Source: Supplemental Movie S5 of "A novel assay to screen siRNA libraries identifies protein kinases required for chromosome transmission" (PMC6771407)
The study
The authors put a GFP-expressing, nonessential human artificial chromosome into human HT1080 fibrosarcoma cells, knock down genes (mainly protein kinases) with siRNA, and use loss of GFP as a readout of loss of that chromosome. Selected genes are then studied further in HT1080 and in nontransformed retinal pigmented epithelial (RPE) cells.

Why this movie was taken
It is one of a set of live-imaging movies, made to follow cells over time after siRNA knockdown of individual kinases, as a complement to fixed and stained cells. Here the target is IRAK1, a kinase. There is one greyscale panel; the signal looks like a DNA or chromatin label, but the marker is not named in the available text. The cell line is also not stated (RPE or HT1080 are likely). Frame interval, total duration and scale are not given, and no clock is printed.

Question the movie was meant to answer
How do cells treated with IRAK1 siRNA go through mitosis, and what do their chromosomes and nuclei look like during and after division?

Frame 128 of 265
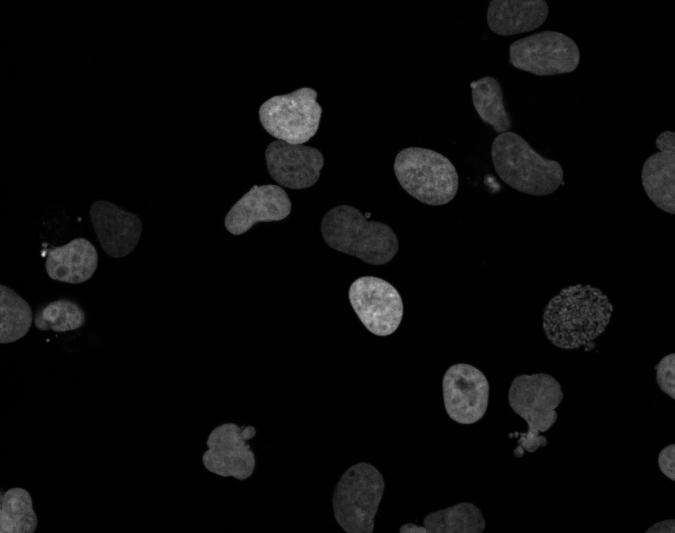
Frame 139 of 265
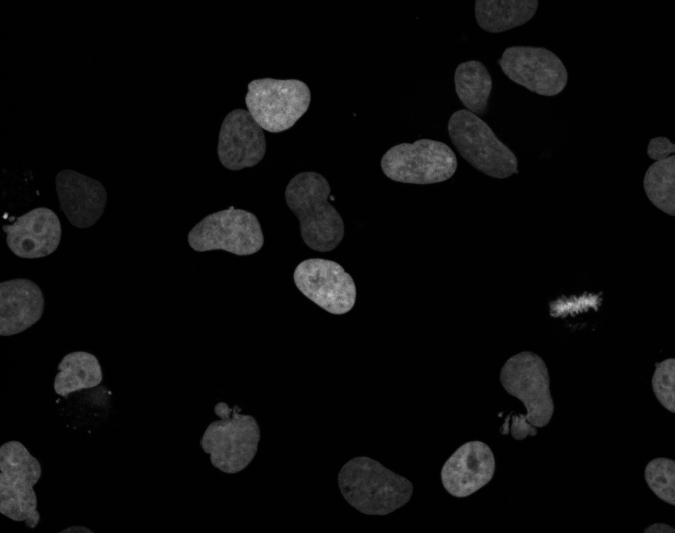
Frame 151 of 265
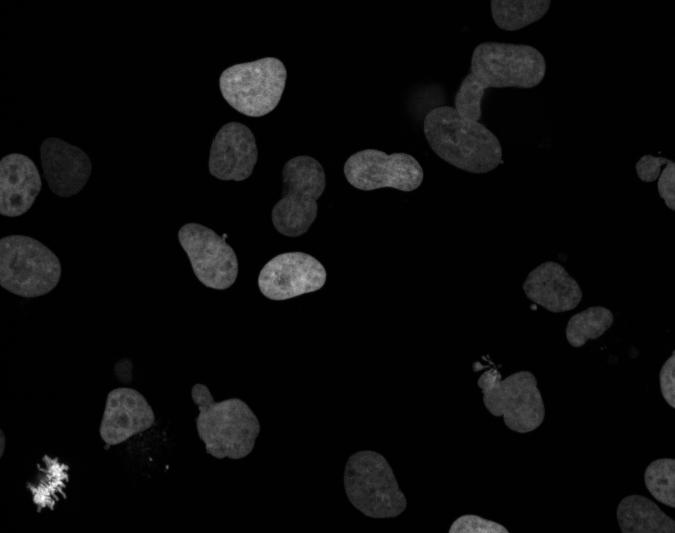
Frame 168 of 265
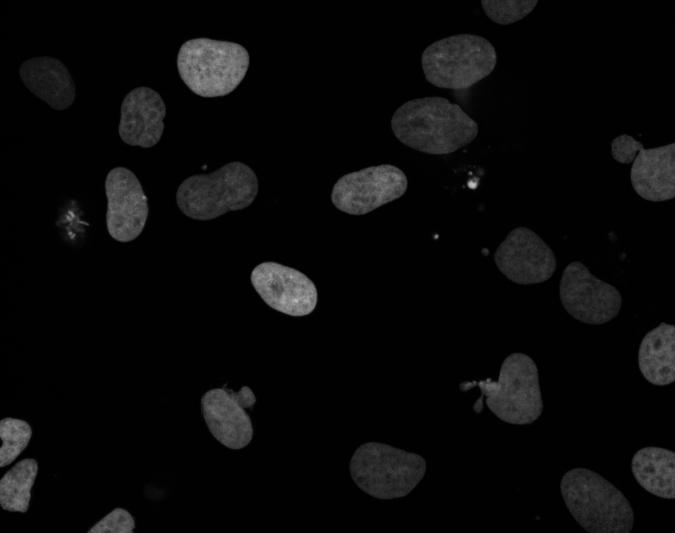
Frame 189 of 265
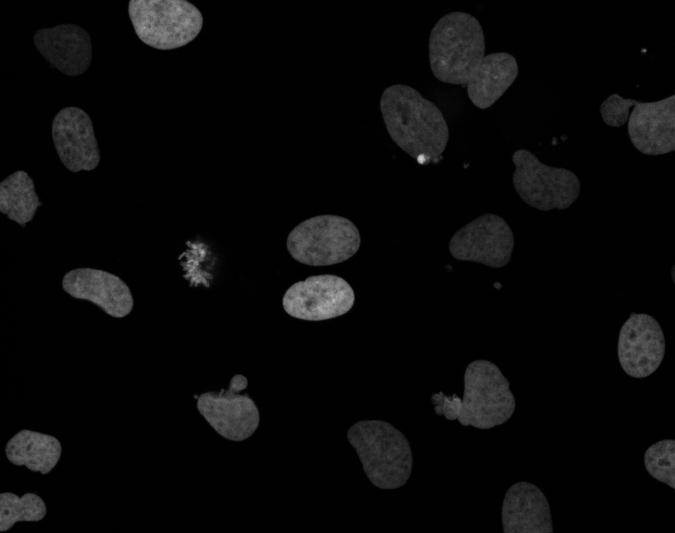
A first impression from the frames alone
Budding seems to return within one lineage after mitosis has erased it. A lobed, budded nucleus condenses (146), forms a plate (151-153) and separates near 157 with no visible laggard. A daughter is notched or clover-like at first (168-183), fairly compact at 205-227, then acquires a deep notch (235-242) and a stalked bud (249-265) without condensing. The identity of this daughter is my reading of sparse frames. If it is right, the bud was not carried through mitosis as a leftover but was rebuilt in the next interphase. That points to a persistent cell state, such as a soft lamina or strong cytoskeletal pulling, and not to a single missegregation event.

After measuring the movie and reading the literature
Nucleus buds again after division in one lineage
In one lineage, a cell with a lobed, budded nucleus divides, and the one daughter that could be followed has a compact nucleus for a while before it folds and shows a small bud again, but with one mother and one daughter this cannot show that abnormal nuclear shape is inherited.

In 1 lineage of 1 movie, a nucleus with lobes and a bud divides, and the 1 of 2 daughters that could be followed later shows a fold and a bud. Whether this is inherited could not be tested: that needs many lineages, z-stacks and lamin or actin labels.

The daughter can be followed by eye from anaphase at 157 to 265. At 168-171 the tracker merges it with its sister and once jumps between them, so identity there rests on sight. 

The mother has two lobes and a bud at 140-146, condenses, forms a plate and separates with no laggard that can be seen. The daughter is irregular at first, notched at about 190-200, and compact at 203-227, with solidity 0.973-0.983. From about 230 it folds, falls to 0.890 at 248 and is partly back at 251 (0.936). A dim bead appears at 242-244 and holds about 3% of nuclear signal at 246-250, with about 0.6 of the body's density. Nothing condenses, and no detached bead lies around the nucleus at 203-230. A bud hidden above or below remains possible: the bead appears as another lobe leaves view, which rotation could give.

The narrower part of the first interpretation is thus favoured, that the bud arose in interphase and was not carried through mitosis. A persistent cell state is not shown. Three unrelated nuclei, seen in sampled frames, also change shape without dividing: two in this movie and one in the control. One smooth-nucleus mother also gives irregular young daughters. These make a memory unnecessary, but none was shown to carry the same lasting, dim, stalked bead. Against calling it ordinary, nuclear-frames below solidity 0.90 are 15.5% here and 5.6% in the control, though repeated cells, touching nuclei and different imaging prevent a treatment comparison.

The passages and Figures 6-8 of the source paper report missegregation, micronuclei and bridges, not interphase budding or shape inheritance; Figures 1-5 were not viewed and the supplements are not available. The nearest paper opened, PMC13761373, shows in mouse fibroblasts that blebs form from normally shaped nuclei after mitosis and that many last until the next one. What is left is a single human lineage seen on both sides of a division. Frame interval and marker are unknown, so no hours are given.

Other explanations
1) Heritable soft-nucleus or high-traction state in the lineage (~15-20%). For: mother, sister (188-199) and daughter irregular. Against: 1 lineage only; irregular young daughters from 1 smooth mother. Needed test, mother-daughter correlation over many lineages: could not be run here.
2) Bud already there at 203-227 but hidden above or below (~15%). For: the bead appears at 242 just as another lobe shrinks out of view (238-241), as rotation would give; a different nucleus with a stalked bud rises from out of focus at 220-226. Against: folding starts earlier, ~230; bead grows over 244-248. Needed test, z-stack: not available.
3) Micronucleus or missegregated chromatin docking to the nucleus (~5-8%). For: the paper reports lagging chromosomes in IRAK1 cells. Against: no laggard seen at 156-159; no detached object at 203-230.
4) Wrong cell (~3%): the tracker merges the daughters at 169-171, but they are distinct by eye.
5) siRNA, transfection or imaging stress raising irregularity; compatible with the main reading. Nuclear-frames below solidity 0.90: IRAK1 15.5%, NC 5.6%, PINK1 5.0%, TRIO 6.4%, STK38 10.1%. These repeat few cells, include touching nuclei, and NC differs in brightness, scale and length, so no treatment effect is claimed or excluded.

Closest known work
PMC13761373 (opened, passages only), mouse fibroblasts with NLS-GFP. Same: blebs form in interphase from normally shaped nuclei, typically within 12 h after mitosis; many persist until mitosis, others are reabsorbed. Left as new: one human lineage seen on both sides of a division; the passages read do not compare mother and daughter. Differs: cells, marker, and the larger folding of the body here.
PMC3206950 (search opening only): interphase budding with a chromatin stalk; other cells, lamin B1 labelled.
PMC10910297 (search opening only): lamin A/C loss raises blebbing and circular deviation; cause not tested here.
PMC2222239 (search opening only): shape inheritance in yeast, closed mitosis, not comparable.
PMC8730821 (search opening only): soft nucleus shaped by cell boundary motion; compatible with folding.

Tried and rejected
Automatic smooth-to-lobed counting gave 5 (main), 1 (NC), 2 (PINK1), 0 (TRIO), 7 (STK38). It did find the target (main, 241), but of the 10 other events drawn most were contacts with neighbours, bright debris or mild bending, so rates are not used. The one NC hit was of this false kind; the real NC fold was found by eye and missed by the detector, for a reason I did not check. 
A second budded nucleus at 222-240 rises from out of focus, so it does not show a new bud. In STK38, a cell already at metaphase at 45 gives one bilobed and one rounder daughter; the mother's shape was not seen, so it cannot test inheritance. 
The first track ran into touching neighbours and was replaced by a check. The sister track jumped onto the other daughter, and its values after 167 are not the sister's.

